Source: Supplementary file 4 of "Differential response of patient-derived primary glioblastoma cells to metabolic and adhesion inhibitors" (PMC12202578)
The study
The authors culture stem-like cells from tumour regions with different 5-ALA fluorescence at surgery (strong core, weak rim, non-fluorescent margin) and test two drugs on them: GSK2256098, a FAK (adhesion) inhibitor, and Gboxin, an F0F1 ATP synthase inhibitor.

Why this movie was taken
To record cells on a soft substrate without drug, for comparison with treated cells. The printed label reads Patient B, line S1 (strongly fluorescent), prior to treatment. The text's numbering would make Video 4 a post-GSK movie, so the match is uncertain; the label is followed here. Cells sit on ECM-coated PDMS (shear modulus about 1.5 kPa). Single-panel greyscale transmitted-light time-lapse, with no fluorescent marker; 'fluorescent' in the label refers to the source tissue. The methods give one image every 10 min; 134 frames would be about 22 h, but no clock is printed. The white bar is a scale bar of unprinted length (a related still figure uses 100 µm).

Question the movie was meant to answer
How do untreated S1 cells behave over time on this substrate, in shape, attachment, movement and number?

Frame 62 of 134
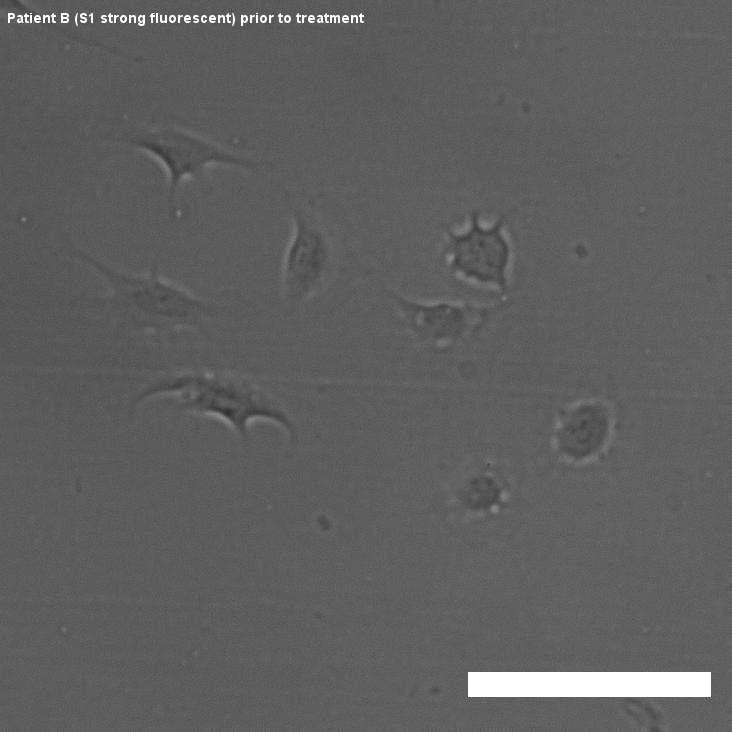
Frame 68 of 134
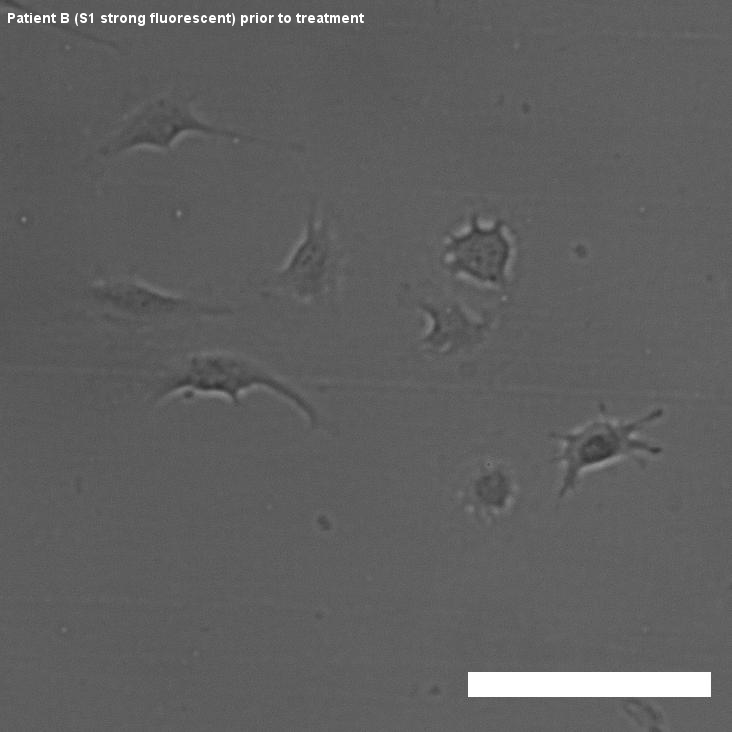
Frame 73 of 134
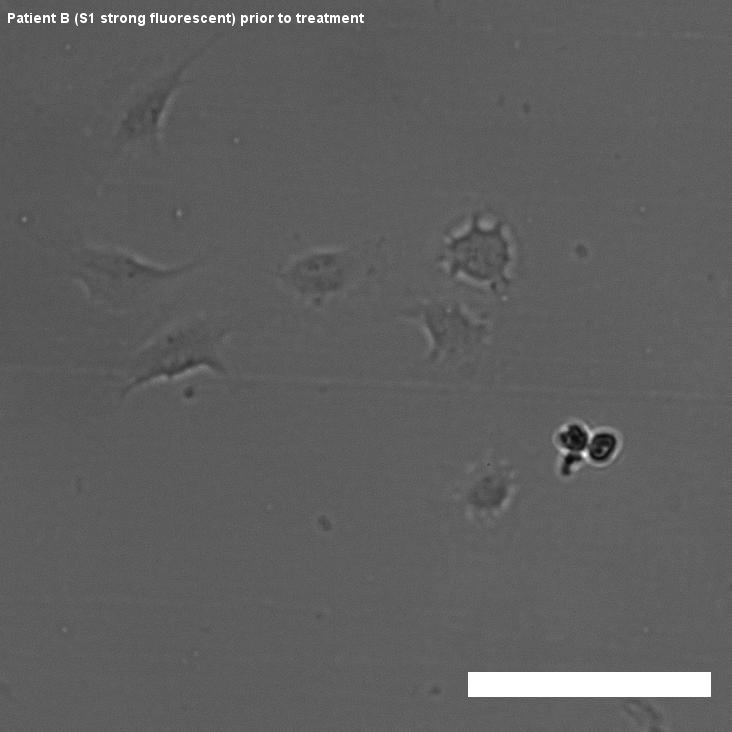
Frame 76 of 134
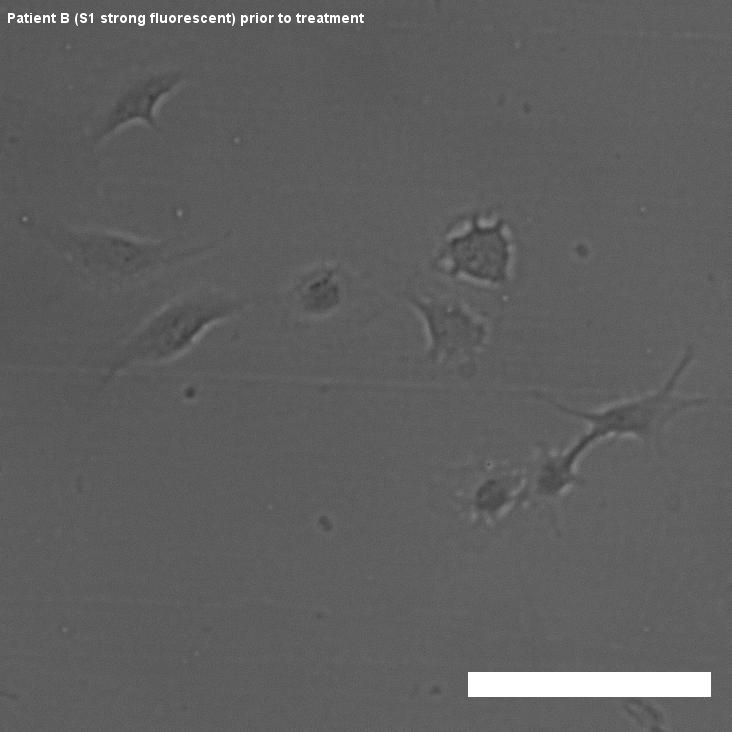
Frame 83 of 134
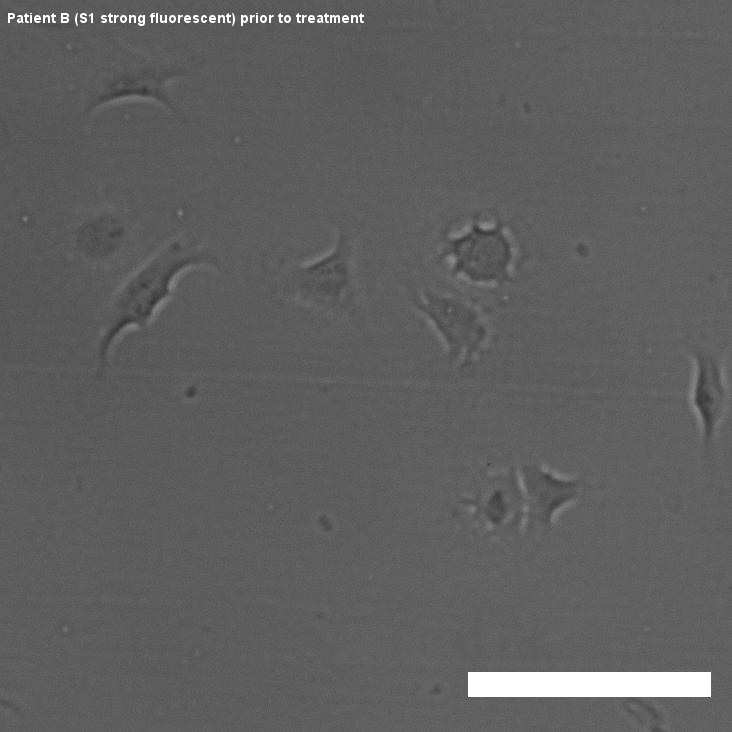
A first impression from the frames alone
The taut concave edge acts as a movable cell rear, and its position predicts travel direction. Seen: the middle cell's taut edge lies on its left while it shifts right (54–76), on top as it moves down (88–92), on the upper right as it moves down and left (96–111), and on top again as it moves down (114–129). The left spindle moves left while its right side is one long arc (92–99), then down and right with the arc on the upper or left side (111–134), travelling sideways to its long axis. Known: contractile rear arcs with a broad opposite front occur in keratocyte-like migration. Inference: these cells may steer by relocating one contractile arc, not by following the tip of their longest process; the long processes often retract without the body following. The notes describe single cases but not this shared rule. The left spindle may also switch from lengthwise to sideways migration.

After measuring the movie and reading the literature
Bright curved edge marks rear; steering unproven
In one untreated tumour cell from frame 54 and in a second late in the movie, a bright inward-curved edge lies at the back as the cell crawls; 7 of 11 tracked cells lean the same way and 4 do not, and whether the edge steers the cell or only trails it was not tested.

No myosin or actin label, drug test or fitted curvature was available, so what the edge does to the cell is untested. What follows is where it lies.

A crawling cell has an advancing front and a withdrawing back. The first reader saw, in two untreated glioblastoma cells, a taut inward-curved edge at the back that moved round and foretold direction. The field does not drift, and the edge positions described for the middle cell are there. From 54 to 130 its motion points away from the edge with mean cosine 0.60; before 54 it is 0.09. The left spindle gives 0.61 from 54 to 104 and 0.77 from 104 on. It moves along its length early (19 degrees) and at 74 degrees to its axis late, while cut by the frame border; the 92-104 value is 26 degrees, so no jump at contact is shown. The longest process predicts nothing in either cell.

Over all cells, 7 of 11 tracks have a cosine of 0.30 or more with future motion and 4 of 11 have 0.10 or less. Pooled, it is 0.21 against 0.09 for shifted edges (p 0.013). Without the two named cells neither future (p 0.33) nor past motion (p 0.38) exceeds control, so no general rule is shown.

Does the edge lead? The evidence is mixed. Against: the middle cell's edge is tied to past as much as to future motion, and the early left spindle to past motion only. For: the left spindle from 54 to 104 is tied more to its future; regression gives the edge weight beyond past direction in this movie, though not clearly without the named cells; and the deepest concavity is weakly forward at two lags.

Of two other movies measured, neither predicts future motion above control, one of two shows the clean past link, and turn side is near chance; untreated W cells still give a small forward regression weight. Three more were only viewed, and no FAK-inhibitor movie was available.

My reading is the ordinary trailing edge of polarised cells, at about 72%; steering keeps about 17%. The source paper's three figures and text do not treat it. The nearest paper opened shows myosin-driven rear retraction starting migration in Dictyostelium, and a model links rear myosin to turning. What remains new is a small example in one glioblastoma line, with one cell turning sideways.

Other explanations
1) The arc steers (about 17%). For: middle cell forward p 0.03 and turn side 0.80; left spindle 54-104 future above past; regression weights above zero; concavity at +2 and +4. Against: no lead in the middle cell; left spindle 1-53 future 0.04; without both named cells p 0.33 and weight 0.15 [-0.01, 0.35]; 0 of 2 other movies; turn side 0.50-0.58 there, near chance.
2) Geometric or tracking coupling only (about 8%). For: withdrawal at the arc shifts the centroid, and lags that share the current frame are inflated. Against: lags sharing no frame stay positive in the middle cell; travel of 84 and 189 px far exceeds jitter.
3) Cells follow their longest process: not supported in the two named cells (0.04; -0.19 and -0.11); per track -0.23 to 0.18.
4) Contact with the disc triggers the left spindle's change: one event, untestable. 38 deg before contact and 26 deg at 92-104 do not show a jump at contact.

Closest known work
Nearest opened: PMC5863766 (by keyword): in Dictyostelium a repellent starts migration by myosin-dependent rear retraction, an attractant by front protrusion. Same: rear-driven start. Differs: species, guidance cue, 1 s timing, myosin reporters.
PMC5705165 (opened by keyword): model in which myosin at the rear boundary gives straight or turning motion. Same principle; no glioma data.
PMC7415261 (opened by keyword): same group, 5-ALA-sorted glioblastoma cells on about 1.5 kPa PDMS; area, elongation, migration; passages read do not mention edge position or turning.
PMC9563996 (abstract only): amoeboid to keratocyte-like switches in Dictyostelium. PMC5039689 (abstract only): keratocyte persistence and rigidity.
Left as new: only that a bright rear arc and one lengthwise-to-sideways change are seen in a patient-derived glioblastoma line. A paper on rear mechanics steering keratocytes is recalled from memory and was not found; a lead only.

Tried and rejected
Arc and concavity detectors: noisy; arc forward-negative, concavity weakly positive at +2 and +4. Lag test first printed nothing, rerun. Longest process as predictor: rejected for the two named cells. Drift and brightness: rejected. Edge against past direction when they disagree: 0.08 against 0.14 at 5 frames here. Corrected in this version: I had called other4's lag -3 result 'past', but it straddles the frame; I had said two neighbours show no link, and the count is 4 of 11 tracks. Many lags and thresholds were tried without correction, so p near 0.02 is weak.

